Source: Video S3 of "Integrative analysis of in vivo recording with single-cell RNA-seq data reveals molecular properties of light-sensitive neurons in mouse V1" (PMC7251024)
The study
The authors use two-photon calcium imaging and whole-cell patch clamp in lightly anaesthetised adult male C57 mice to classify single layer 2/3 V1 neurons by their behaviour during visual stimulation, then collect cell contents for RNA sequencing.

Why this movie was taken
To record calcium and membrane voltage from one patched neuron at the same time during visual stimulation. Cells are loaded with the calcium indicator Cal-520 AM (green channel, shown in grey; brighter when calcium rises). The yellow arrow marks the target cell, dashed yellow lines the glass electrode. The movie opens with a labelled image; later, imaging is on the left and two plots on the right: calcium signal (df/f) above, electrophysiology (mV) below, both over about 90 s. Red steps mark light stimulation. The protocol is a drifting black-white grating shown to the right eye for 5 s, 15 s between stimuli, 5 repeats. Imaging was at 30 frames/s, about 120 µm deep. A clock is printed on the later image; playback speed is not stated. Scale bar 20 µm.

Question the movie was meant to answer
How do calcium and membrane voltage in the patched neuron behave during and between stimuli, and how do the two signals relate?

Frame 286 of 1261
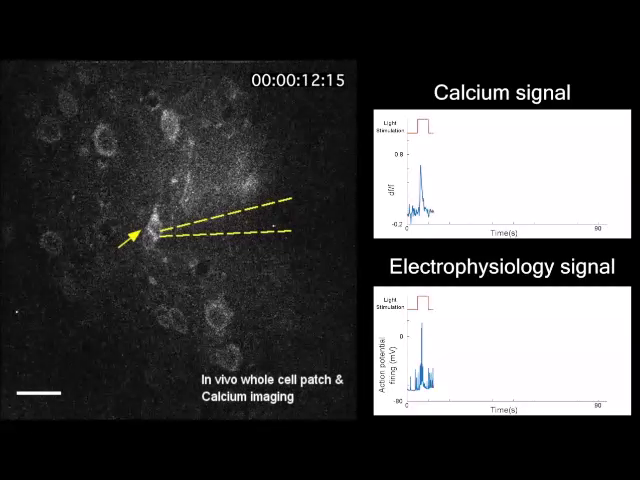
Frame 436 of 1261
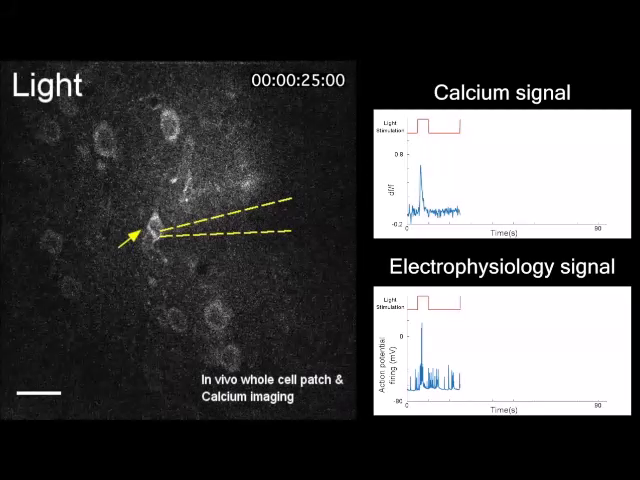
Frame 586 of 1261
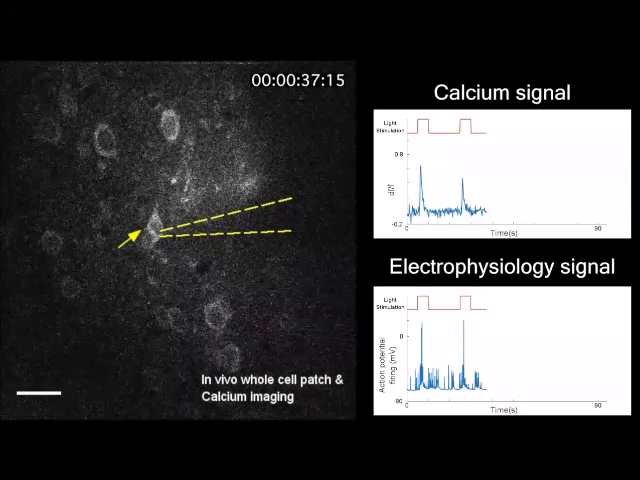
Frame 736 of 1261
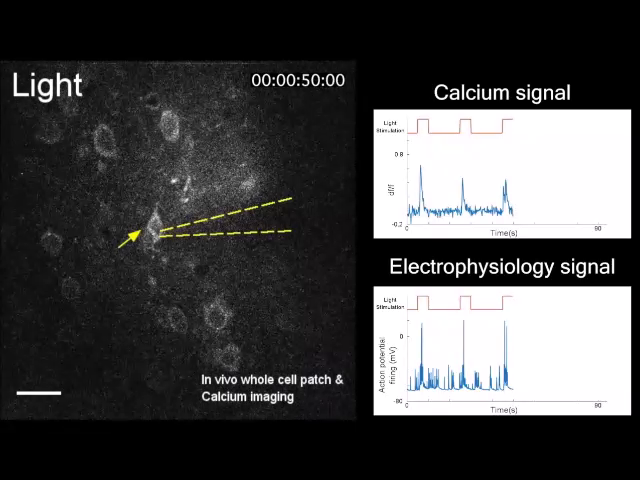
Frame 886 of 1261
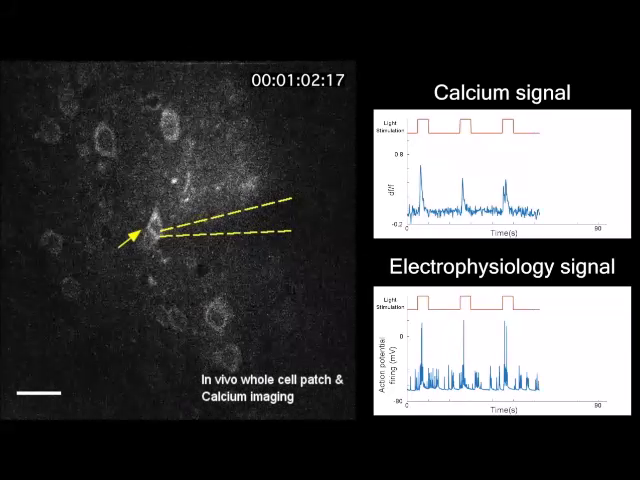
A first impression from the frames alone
Frequent 15-30 mV depolarisations form a class separate from full spikes, with a gap between them. The plotted voltage has two populations. One is many brief events peaking at about -50 to -35 mV. The other is a few overshooting spikes at about +10 to +20 mV, with little plotted in between. Somatic calcium stays flat during the small events, even when they come in clusters (about 10-14, 31-33 and 78-81 s). Ordinary summed synaptic input would be expected to cross threshold more often from peaks this depolarised. Full spikes clipped by downsampling should give a spread of heights that fills the gap, and clusters of them should raise calcium. Spikelets, electrotonically filtered dendritic or axonal spikes, gap-junction events or a raised threshold are therefore possible, though large synaptic barrages remain the simplest reading. The notes mention spikelets but do not use the amplitude gap as evidence.

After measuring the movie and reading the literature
Gap below spikes is probably just firing threshold
Between its few full spikes this one visual-cortex neuron shows many smaller voltage bumps with little or no calcium rise, and because their sizes form one continuous range ending near where spikes start, the gap is not evidence for a special class of event.

The tests that would decide the cause, full-rate waveforms, hyperpolarisation or synaptic block, cannot be run on a plotted trace. What follows concerns one neuron and one recording.

The first reader saw two kinds of voltage event separated by an empty band, with calcium following only the large ones. That description is correct. Of 66 peaks in the growing plot, 59 were small (median -45 mV, none above -34 mV), 7 were full spikes (about +8 to +22 mV), and none lay between. All 5 spike volleys fell within light stimuli. Calcium measured from the raw image rose 0.31-0.56 df/f at 5 of 5 volleys. During small events it exceeded quiet periods by only 0.006 (SEM about 0.004): a slight positive difference, a few per cent of a spike response. The image did not drift.

The interpretation does not follow. Any spike threshold makes such a gap: a depolarisation either stays below it or runs to the spike peak. A separate class should cluster at its own amplitude. One broad group fits the small events better than two or three and reaches to within a few millivolts of baseline, although taking the tallest value per 0.25 s could hide a narrow class. Their ceiling lies where the spikes begin: columns beside spikes reach -34 to -35 mV, elsewhere the maximum is -36 mV. That difference is only one or two pixels, and 3 of 7 peaks near spikes are lower (-39 to -52 mV). A published in vivo layer 2/3 threshold of -41.6 mV after a 10 mV correction is about -32 mV uncorrected, so peaks at -40 mV need not fire. Another study gives 24 +/- 4.7 mV above rest, which would make the 33 mV here high.

Shape gives weak support. Full spikes are lines of constant ink; 4 of 6 isolated small events broaden towards the base as a rendered 100 ms synaptic potential does and a single 4 ms spikelet does not. The other 2 are uninformative, and clusters of spikelets would also broaden. Clipped spikes are unlikely, because simulated undersampling always puts some peaks in the gap.

The other three movies hold no comparable record. Fig. 1G plots a different recording with the same small events, full spikes and empty band; the passages read do not discuss the small events.

I put ordinary subthreshold synaptic volleys at about 80%. That they are synaptic is inferred. Spikelets remain possible, but the amplitude gap is no evidence for them.

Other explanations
Spikelets (failed axonal spikes, gap-junction or dendritic spikes), about 13% as a major component. For: 4-33 mV sizes, little somatic calcium, neocortical pyramidal gap-junction spikelets of 4-28 mV are published, and 2 of 6 isolated events are compatible in shape. Against: no amplitude cluster, 4 of 6 isolated events wide-based, ceiling at the level where full spikes start. Not excluded, especially for a minority or for clusters.
Full spikes clipped by plotting, about 3%. Simulated spikes sampled every 2-20 ms always leave some peaks between -30 and 0 mV (4-37%), and at 5 ms only 21% exceed 0 mV; 0 of 66 peaks are in the gap. Against this dismissal: the +8 to +22 mV spread of spike tops could reflect mild sampling loss, and the simulated waveform is idealised.
Unusually raised threshold. The ceiling is about 33 mV above rest, against 24 +/- 4.7 mV in lightly anaesthetised rat cingulate L2/3 (nearly 2 SD higher) and about -32 mV uncorrected in awake mouse S1 (similar). High-normal at most; this is a variant of the best explanation.
Recording artefact (access, movement), about 4%. Baseline is stable at -66 to -67 mV, image drift is 0.2 px or less, events cluster with slow tails; access resistance for this cell is not given in what I read.

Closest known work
Nearest opened: PMC5898699, awake mouse S1 L2/3 whole-cell. Same: positively skewed subthreshold Vm and depolarised spike threshold (-41.6 mV corrected by 10 mV). Differs: S1, awake, no calcium. What is left as new: nothing beyond one more example, in anaesthetised V1 with calcium.
PMC5009664 (opened): lightly anaesthetised rat cingulate L2/3. Same: visually evoked sub- and suprathreshold responses, threshold 24 mV above rest. Differs: species, area, anaesthetic.
PMC8018737 (opened): awake mouse V1 patch. Same: subthreshold visual responses, with 3 naive-mouse and 6 experienced-mouse cells showing no spiking response. Differs: awake, 5 Hz oscillations.
PMC4758619 (opened): awake V1 L2/3, pyramidal cells fire about 1.2 Hz at rest; Vm uncorrected, estimated junction potential 14.9 mV.
PMC5221759 (opened): model of axon-initiated spikelets, under 20 mV and all-or-none. Differs: needs fast, stereotyped events, not shown here.
PMC2859939 (opened): slice gap-junction spikelets between pyramidal cells, 4-28 mV, decay 8.2 ms. Differs: rare, slice, not tested here.
PMC6879601 (opened): V1 L2/3 calcium and model; no Vm event sizes found.
A published account of V1 spikelets and one of large subthreshold 'bumps' in auditory cortex were recalled from memory but not found in the searches, so they are leads only.

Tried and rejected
A first ink extraction failed because its background subtraction removed the trace; redone against white. Event timing finer than 0.25 s, rise times and true widths cannot be obtained: one column is 0.47 s. My first reading that all isolated events widen was too strong: compared at levels away from the tip, 4 of 6 do. Calcium-voltage lag was not interpreted, because an offset of about 0.2-0.3 s is within plotting error. Exact spike counts were dropped because bursts merge into one line. The plotted calcium trace was not calibrated; its axis-tick search was unreliable, so raw pixels were used. Literature searches for V1 spikelets and auditory-cortex bumps returned no direct match.

